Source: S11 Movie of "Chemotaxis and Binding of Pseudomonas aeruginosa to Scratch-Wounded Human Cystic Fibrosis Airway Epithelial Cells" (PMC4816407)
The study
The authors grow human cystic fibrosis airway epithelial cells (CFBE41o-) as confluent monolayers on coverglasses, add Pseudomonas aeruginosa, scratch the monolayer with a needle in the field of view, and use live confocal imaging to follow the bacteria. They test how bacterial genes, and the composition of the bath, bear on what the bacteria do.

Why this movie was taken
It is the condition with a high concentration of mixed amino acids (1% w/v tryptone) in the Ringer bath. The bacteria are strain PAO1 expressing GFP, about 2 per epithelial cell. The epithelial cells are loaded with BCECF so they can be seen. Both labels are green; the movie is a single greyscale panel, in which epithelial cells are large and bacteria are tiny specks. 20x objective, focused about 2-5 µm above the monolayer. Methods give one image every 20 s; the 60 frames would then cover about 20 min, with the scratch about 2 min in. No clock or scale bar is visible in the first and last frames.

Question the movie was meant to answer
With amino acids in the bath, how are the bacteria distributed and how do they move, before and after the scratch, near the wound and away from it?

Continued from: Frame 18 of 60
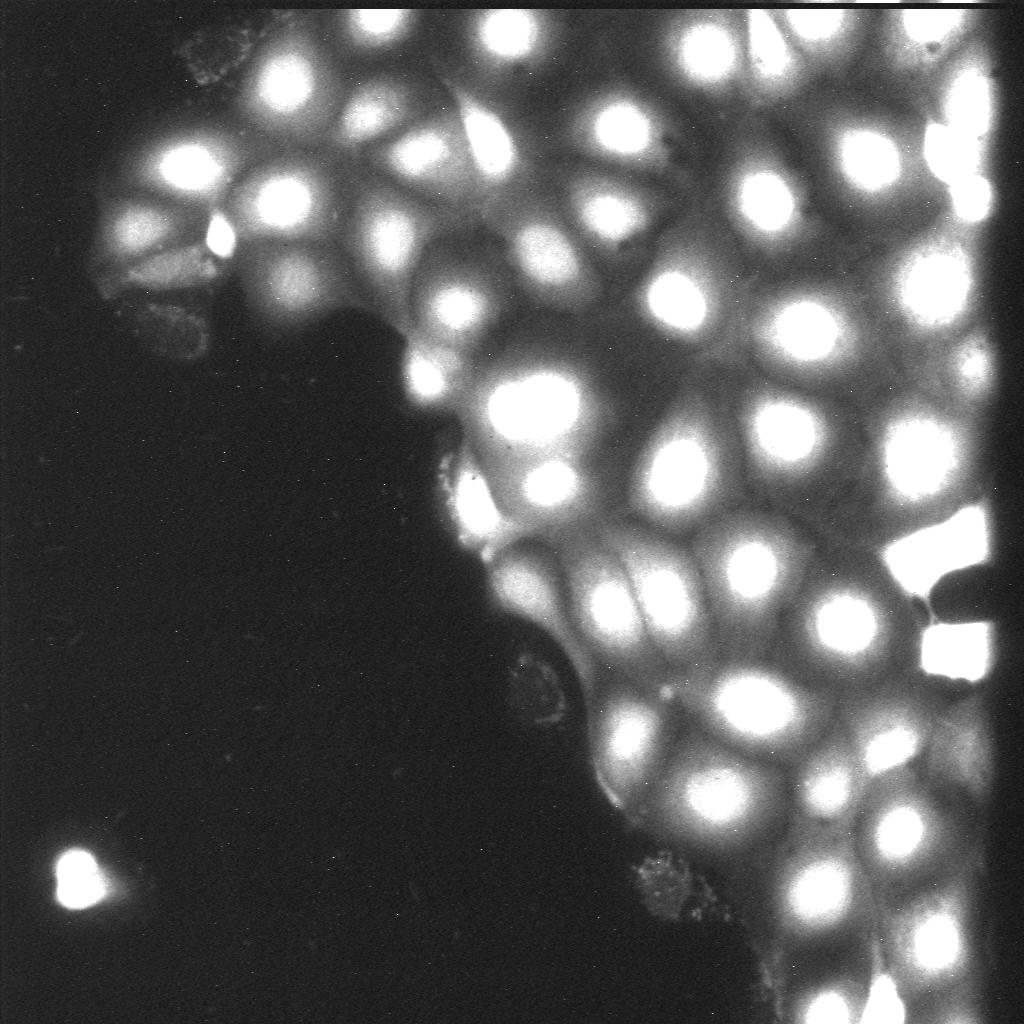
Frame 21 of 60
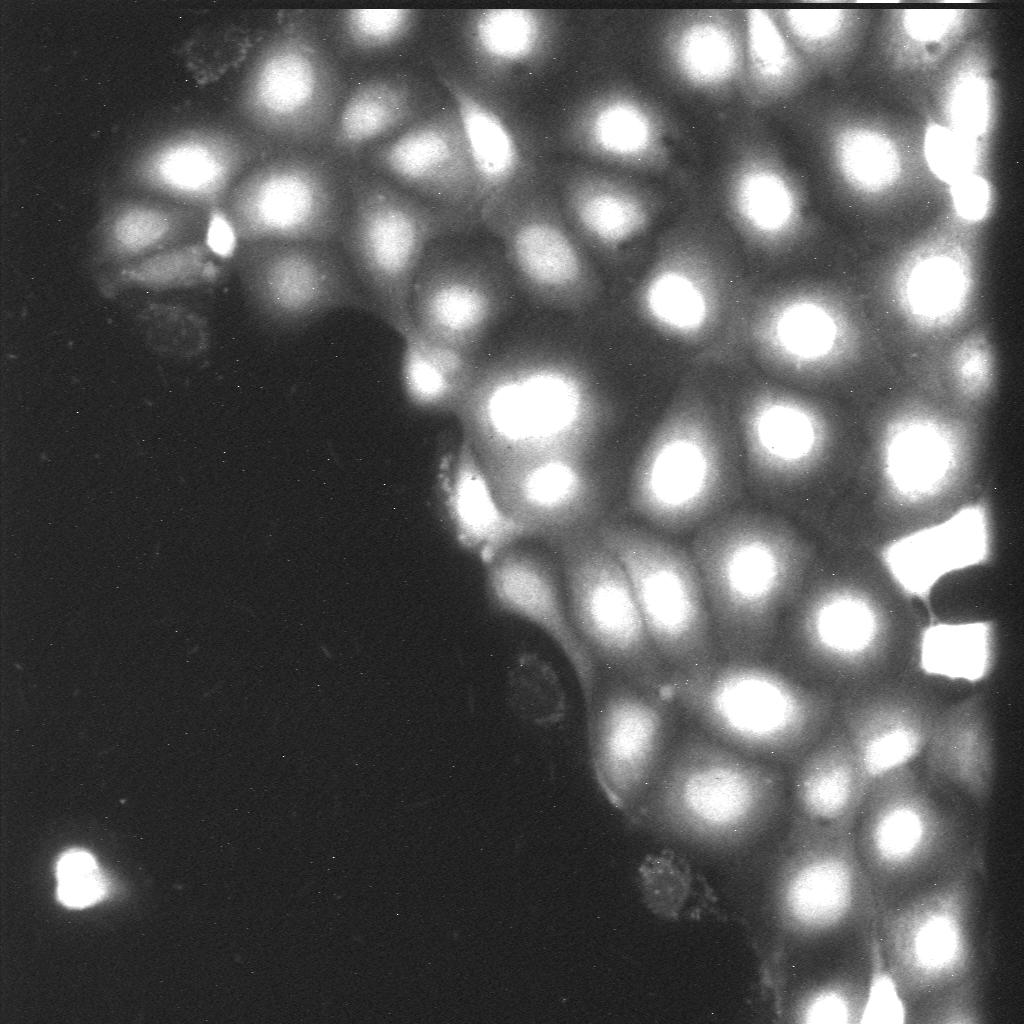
The system is close to steady about five minutes after the first damage: the surviving border cells neither advance nor retract, and the stranded pair keeps its BCECF. Several intact cells, including some well back from the wound, dim slightly at their centres. Gradual bleaching, slow dye loss or a small focus drift could each explain this, so it is not evidence of new injury. As its saturated signal shrinks, one large cell near the edge shows two lobes, perhaps two nuclei or two closely apposed cells.

The ghosts hold their positions, and the lowest gathers little further haze. The granules of the others look softer, which suggests a focus change rather than bacteria arriving or leaving.

PAO1 are still changing place. Short streaks in different directions appear over the bare area where none lay a minute earlier, while specks below the border come and go between images. These fit swimmers crossing the focal layer, and continued turnover without build-up at the ghosts argues that few are being retained there.

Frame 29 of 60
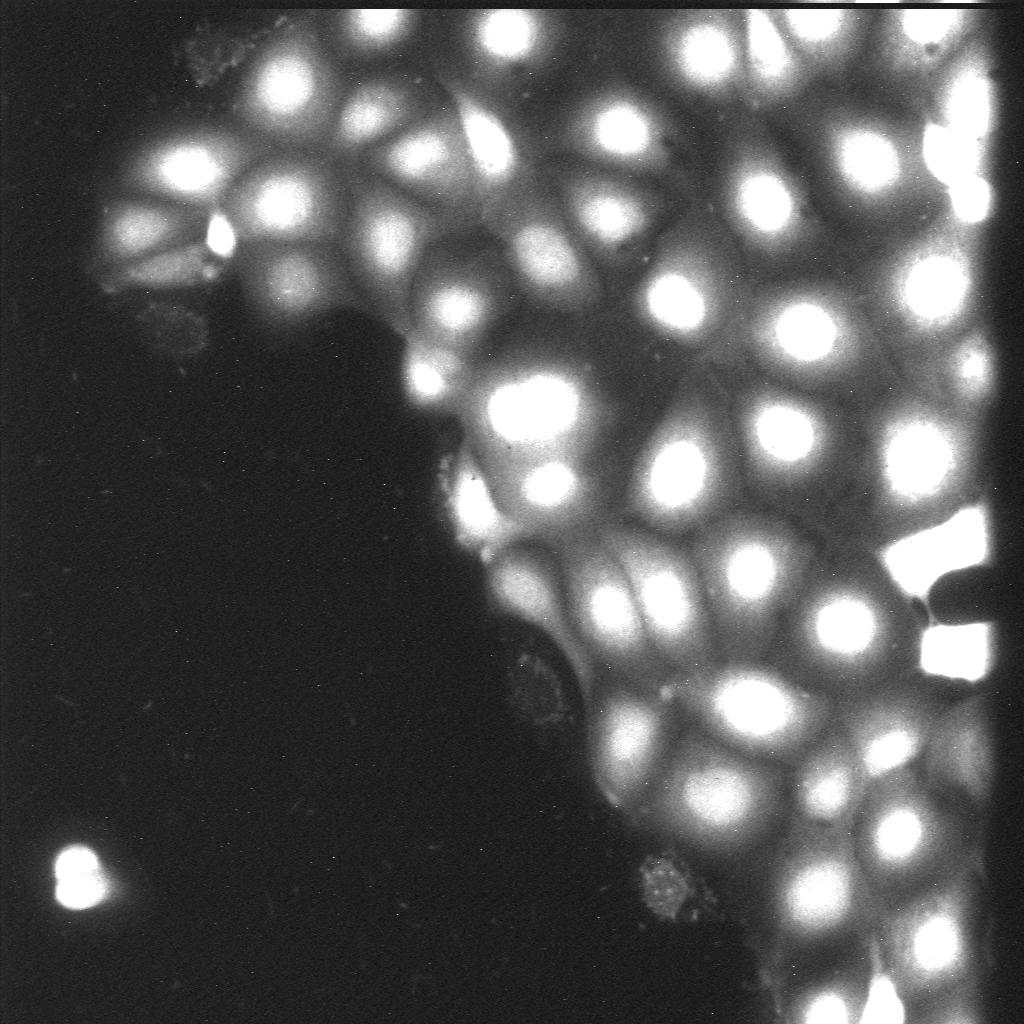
The wounded epithelium is holding rather than repairing. Nearly eight minutes after the first damage, border cells keep their BCECF, and the edge neither advances nor retracts. Coordinated crawling into a wound usually takes longer than this in other epithelia. The stranded pair develops a clearer waist between two rounded lobes, probably because both cells are contracting with few attachments left.

The lowest ghost is condensing. Its central body becomes smaller and about 60% brighter than at the last note, and distinct bright spots inside it largely stay put. A collapsing nucleus whose chromatin is collecting dye would do this; a change of focus alone should not, because nearby intact cells do not brighten to match. A few specks lie beside the topmost ghost, and some may be attached bacteria, but neither ghost acquires a growing cluster.

PAO1 appear as soft specks and short streaks of mixed orientation across the bare area and over intact cells well back from the edge. About 30-50 are detectable in the bare area per image, in changing positions, which fits continued swimming without arrival of a swarm. In the study's tryptone-free Ringer movie with this strain and dye, the bare area and ghosts were by this time crowded with bacteria. That contrast supports, but does not prove, masking of the leaked attractants by tryptone.

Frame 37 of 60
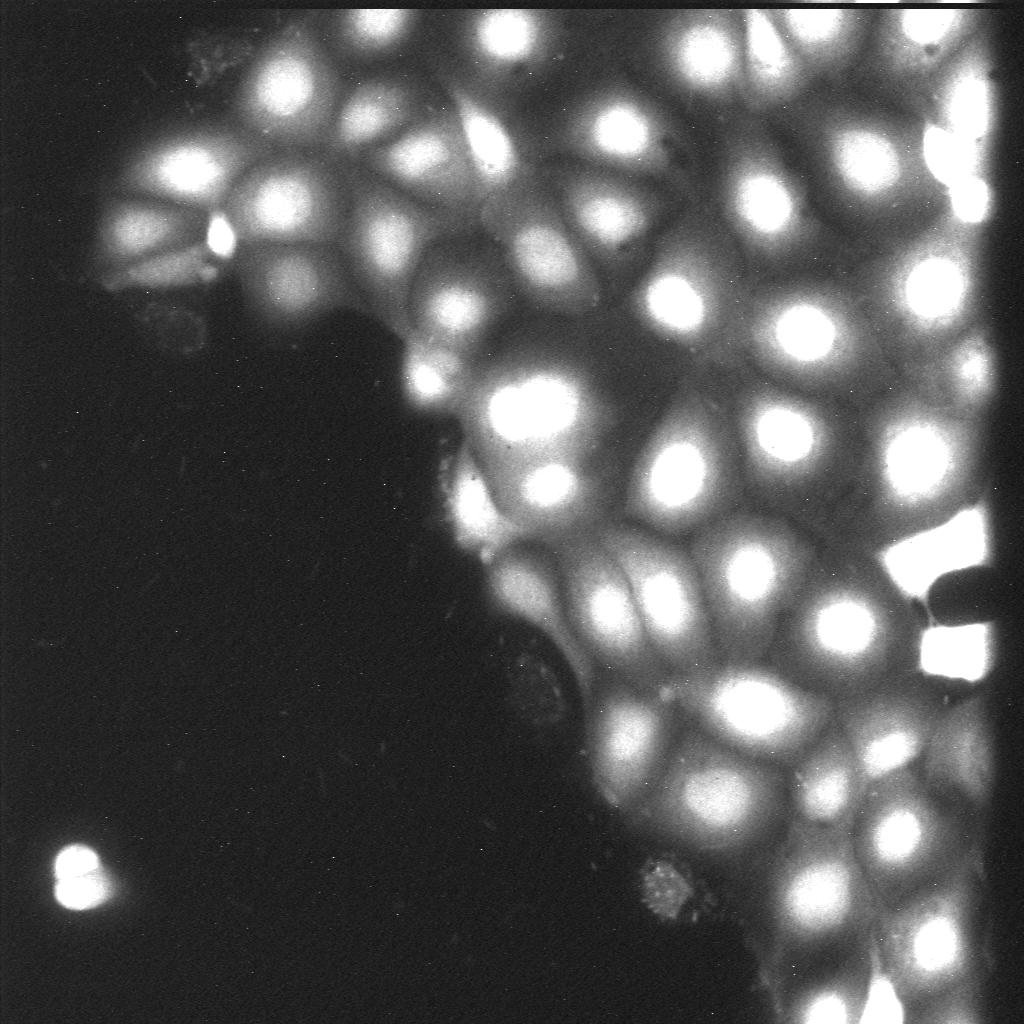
The wounded epithelium remains in a holding state about ten minutes after the first damage. Border cells keep their BCECF and the edge neither advances nor retracts. In the stranded pair, a dark seam now separates the two lobes. It sharpens as their saturated dye signal shrinks slightly, which supports two closely apposed cells with intact membranes. The large bilobed cell near the edge also shows a deeper notch, probably because gradual dye loss or bleaching is lowering its saturated signal.

PAO1 keep turning over, but fewer are in view: specks and streaks in the bare area fall from about 35-40 per image to about 19. The ones that remain are as bright as before, so GFP bleaching or a simple loss of focus is unlikely; bacteria may be settling or moving out of this plane. Faint streaks of mixed orientation still lie at new places. Several specks lie over one intact cell back from the lower edge in the latest image. They could be visiting bacteria, but a single image cannot show attachment.

The lowest ghost goes on shrinking and brightening slightly with the same set of bright spots, which favours condensing nuclear material over continuing recruitment. The missing swimmers have not collected there or on the other ghosts, so dead cells show no clear advantage as bacterial targets in tryptone.

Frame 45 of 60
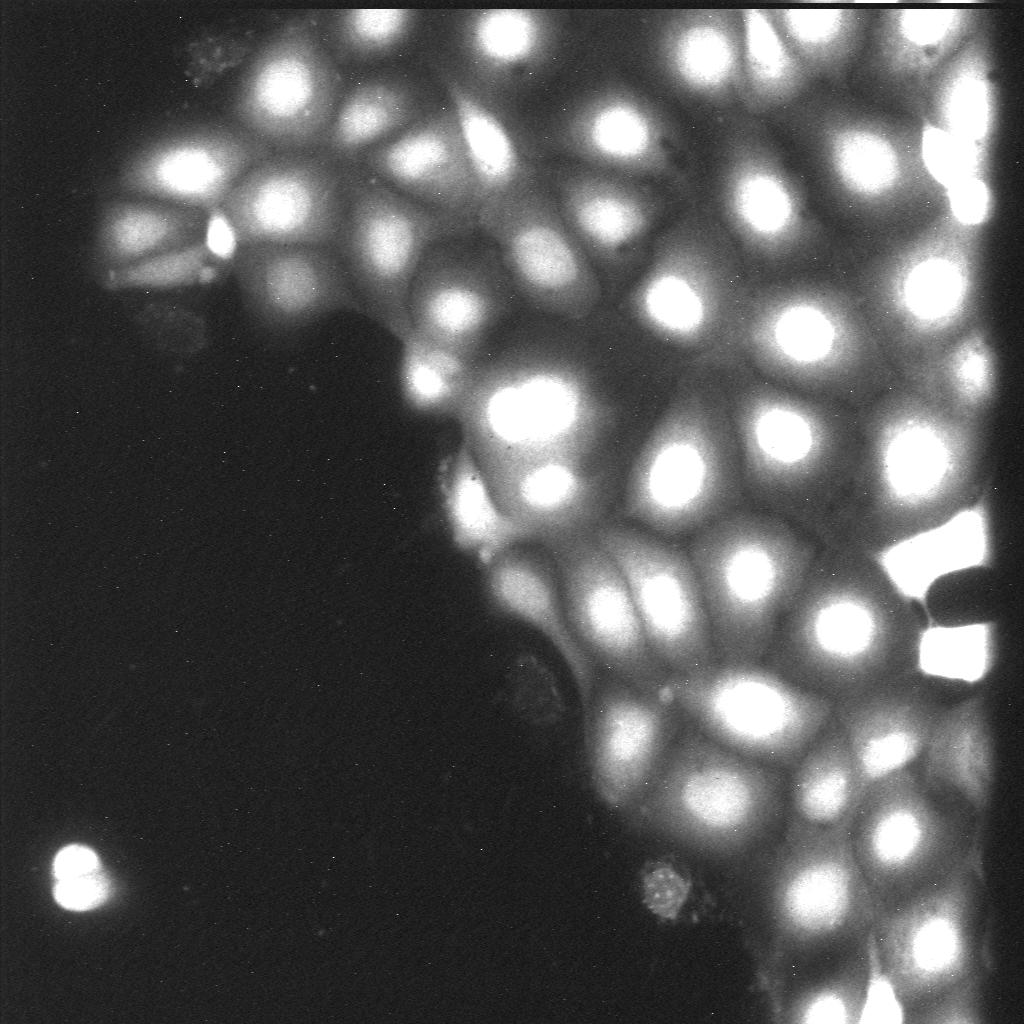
The wounded epithelium is still holding about 13 minutes after the first damage. Border cells keep their shape and BCECF, and none visibly extends into the bare area. The stranded pair also keeps its dye and its seam, so both cells still appear intact.

The specks over the intact cell back from the lower edge disperse within about a minute and do not re-form there. They are better explained as PAO1 passing through the focal layer than as stable attachment. Visible bacteria continue to thin out: the bare area has about 11 specks and streaks in the latest image, against about 19 at the last note. Numbers over intact cells fall too, so the bacteria are not simply moving from the wound to living cells. They could be settling, attaching where they are hidden, or swimming at another height; slower swimming cannot be judged from images 20 s apart.

The lowest ghost brightens further and stays compact, with several discrete spots in much the same places. Condensed nuclear material collecting dye explains this better than arriving bacteria. Neither it nor the fainter ghosts builds up a cluster. The dead cells therefore still retain no obvious excess of bacteria, as expected if tryptone masks their leaked amino acids.

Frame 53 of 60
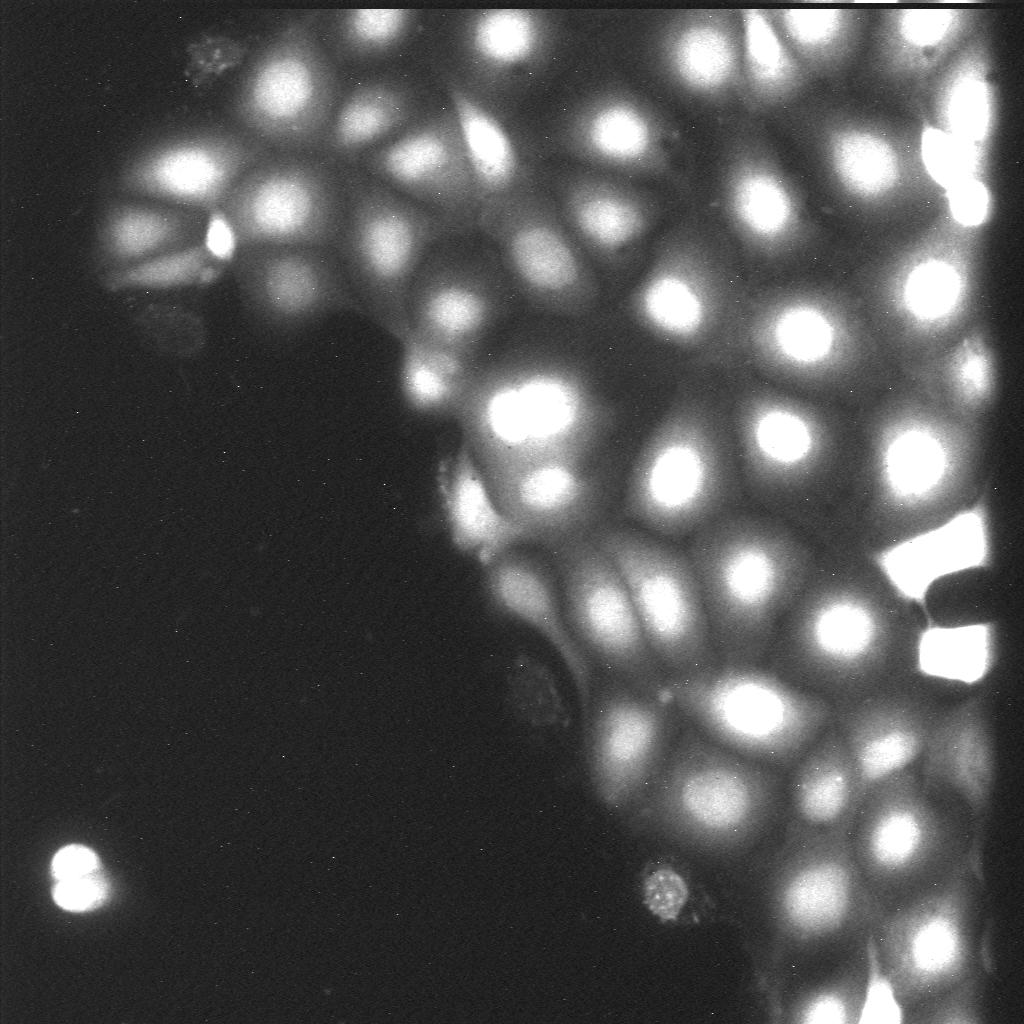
The wounded epithelium is still holding nearly 16 minutes after the first damage. Border cells keep their outlines and BCECF, the bare area is not being resurfaced, and the stranded pair remains intact. Many intact cells, near the wound and away from it, look dimmer at their centres over the last two images. A small focus shift explains that better than simultaneous leakage. The topmost and lowest ghosts behave differently: both have been brightening gradually for minutes, and a compact, spotted body now stands where each granular ring once surrounded a dark centre. Their dead nuclei are probably condensing and taking up dye.

Another ghost, lying in the hollow beneath the tail of a curved edge cell, carries a few brighter specks along its margin facing the epithelium. They include short rods that change over the last few images, so some are probably visiting or briefly attached PAO1, although exposed granules are also possible. No cluster grows there. A faint, slightly curved streak just below the upper ghost lies where none was before and is probably a swimmer. Only about ten specks per image remain in the bare area. PAO1 therefore still visit dead cells without massing on them, consistent with tryptone masking leaked attractants.

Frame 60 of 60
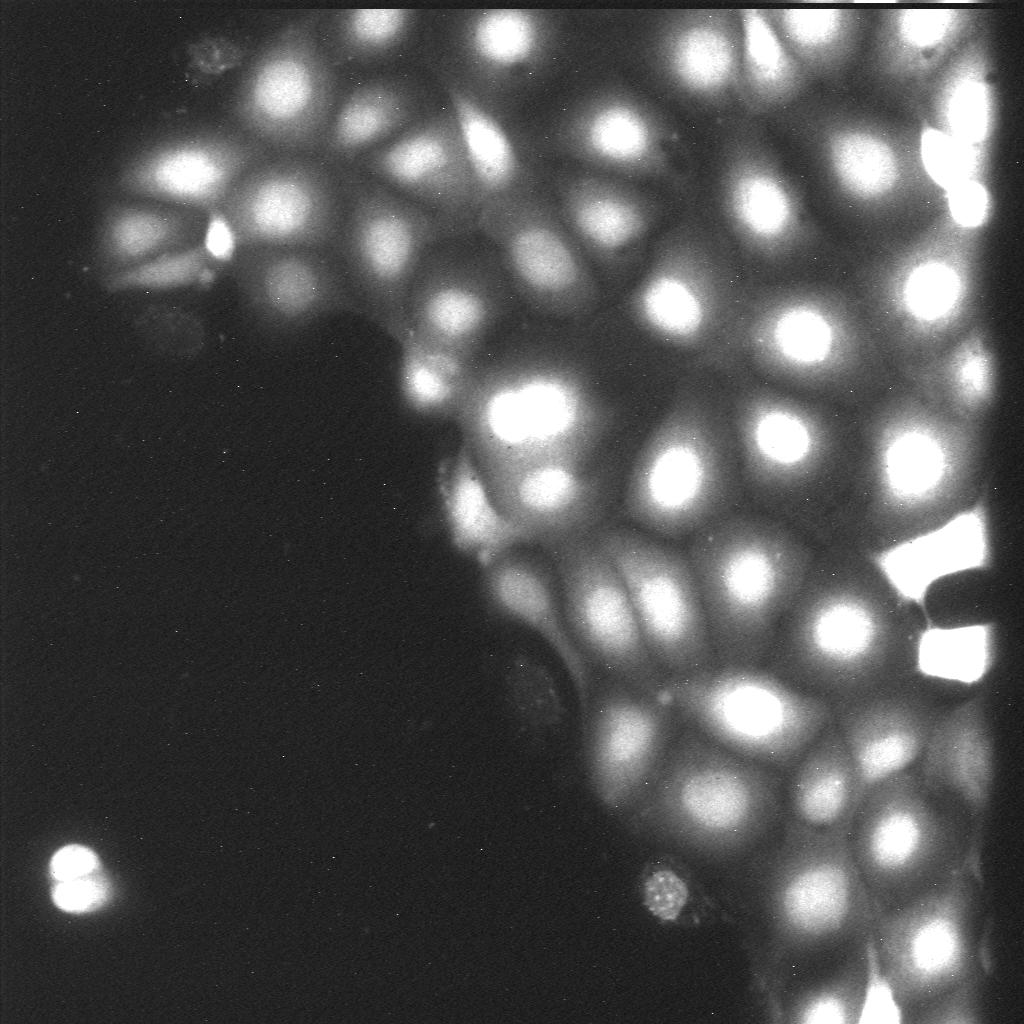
By the end, about 18 minutes after the first damage, the two populations remain largely independent: the epithelium holds its wound edge without closing it, and PAO1 stay sparse without massing on dead cells. The border cells and stranded pair keep their BCECF. The curved streak below the upper ghost has gone, while new specks lie around that ghost and far out in the bare area, as expected of swimmers passing through the focal layer. Specks also appear over intact cells back from the edge and vanish within an interval or two, so brief visits are not confined to the wound. The bare area holds steady at roughly 8-14 specks per image.

The lowest ghost remains a compact, bright body with its spots in place, which favours a condensed nucleus over recruited bacteria. Tryptone probably occupies the amino-acid chemoreceptors, leaving leaked amino acids little contrast to steer by. The study's tryptone-free Ringer movie with the same strain and dye makes that more likely, because bacteria there crowded the wound and one large ghost within about ten minutes. Reduced adhesion could also limit build-up here, and images 20 s apart cannot measure swimming or turning.

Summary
The CFBE41o- epithelium is a barrier of living cells that hold BCECF behind intact membranes, and PAO1 swims in the bath above it. For the first 80 s (frames 1-5) the sheet was closed, with sparse, scattered bacterial specks. Between about 1 min 40 s and 2 min (frames 6-7) the needle removed a broad area. Torn cells lost most of their dye within one interval, so small solutes such as amino acids and ATP probably escaped too. Residual haze in several ghosts roughly halved in the next 20 s and then drained more slowly. From about 3 min to 19 min 40 s (frames 10-60) the surviving edge neither advanced nor retracted, and its cells stayed loaded while dimming slowly, probably through bleaching, slow dye loss or focus drift. The topmost and lowest ghosts instead condensed into brighter bodies. Specks and streaks kept changing place over both the bare area and the intact cells, as swimmers crossing the focal layer would. Detectable ones in the bare area fell from about 60 per image just after the tear to about 22 (frames 12-16), recovered to about 30-50 (frames 19-31), then declined to about 10 (frames 47-60). No ghost gained a growing cluster. Tryptone probably masks the leaked amino acids, but this movie alone cannot prove that.

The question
With amino acids in the bath, the bacteria were scattered and mobile before the scratch, without preference for any cell (frames 1-5), and did not swarm afterwards. After the first minutes their density was similar over the bare area and over the thin margins of intact cells, and no ghost or border cell acquired a lasting build-up through about 18 min (frames 10, 29, 37 and 60). The strip of bare area closest to the cells held up to about twice the density further out (for example frames 21-30); this could be a weak residual attraction, slower swimming near cells or twitching cell margins. Short streaks of mixed orientation (frames 5, 18 and 37) suggest swimming without a shared direction.

The controls sharpen this. In the matching Ringer movie without tryptone (S9, same strain and dye), specks in the bare area rose about fivefold in the eight or nine minutes after wounding and one large ghost became covered with bacteria, before numbers fell again. In the mutant lacking PctA, PctB and PctC (S10, Ringer), no comparable cluster appeared. Both fit masking of amino-acid chemotaxis here. The late fall in visible bacteria also occurs in S9, so it need not be due to tryptone.

Speed and turning are not measurable at 20 s intervals, bright BCECF hides bacteria over cell centres, and bacteria here are about half as bright as in S9, so some are missed. Reduced adhesion in tryptone remains possible; *P. aeruginosa* binds necrotic cells in other work [PMC5158079].

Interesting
1. The lowest ghost's dark centre fills, then compacts into a round body with fixed bright spots, losing about a third of its area while its signal rises nearly threefold (frames 21-60). The topmost ghost does this more weakly, while the upper ghost simply fades. Total signal rises too, so the body is probably collecting dye as well as condensing. Many dead cells in the pH 8 Ringer movie (S7) show similar bright round bodies. Divalent cations from the bath could drive it: raising calcium or magnesium compacts chromatin in permeabilised HeLa cells [PMC3694102]. Bound BCECF, a nuclear stain in the bath, or released GFP could supply the signal. Confidence is moderate to high for condensation and low for the signal's source. Hoechst in a separate channel, wounding with and without divalent cations, and a wound without bacteria would distinguish these.

2. Some cells at the new edge, including the elongated one in the upper lobe, dimmed at wounding but then held nearly constant dye to the end. They may have torn and resealed their membranes. Confidence is low to moderate, since flattening also dims cells. Propidium iodide added before and a second impermeant dye added after the scratch, with and without calcium, would test resealing.

3. The stranded pair kept its dye after losing its neighbours, rounded, and showed a sharpening seam (frames 18-60). The cells may be tightly joined, perhaps recent daughters. Survival is well supported; their relationship is a guess. Time-lapse before wounding, with junction and tubulin labels, would test it.

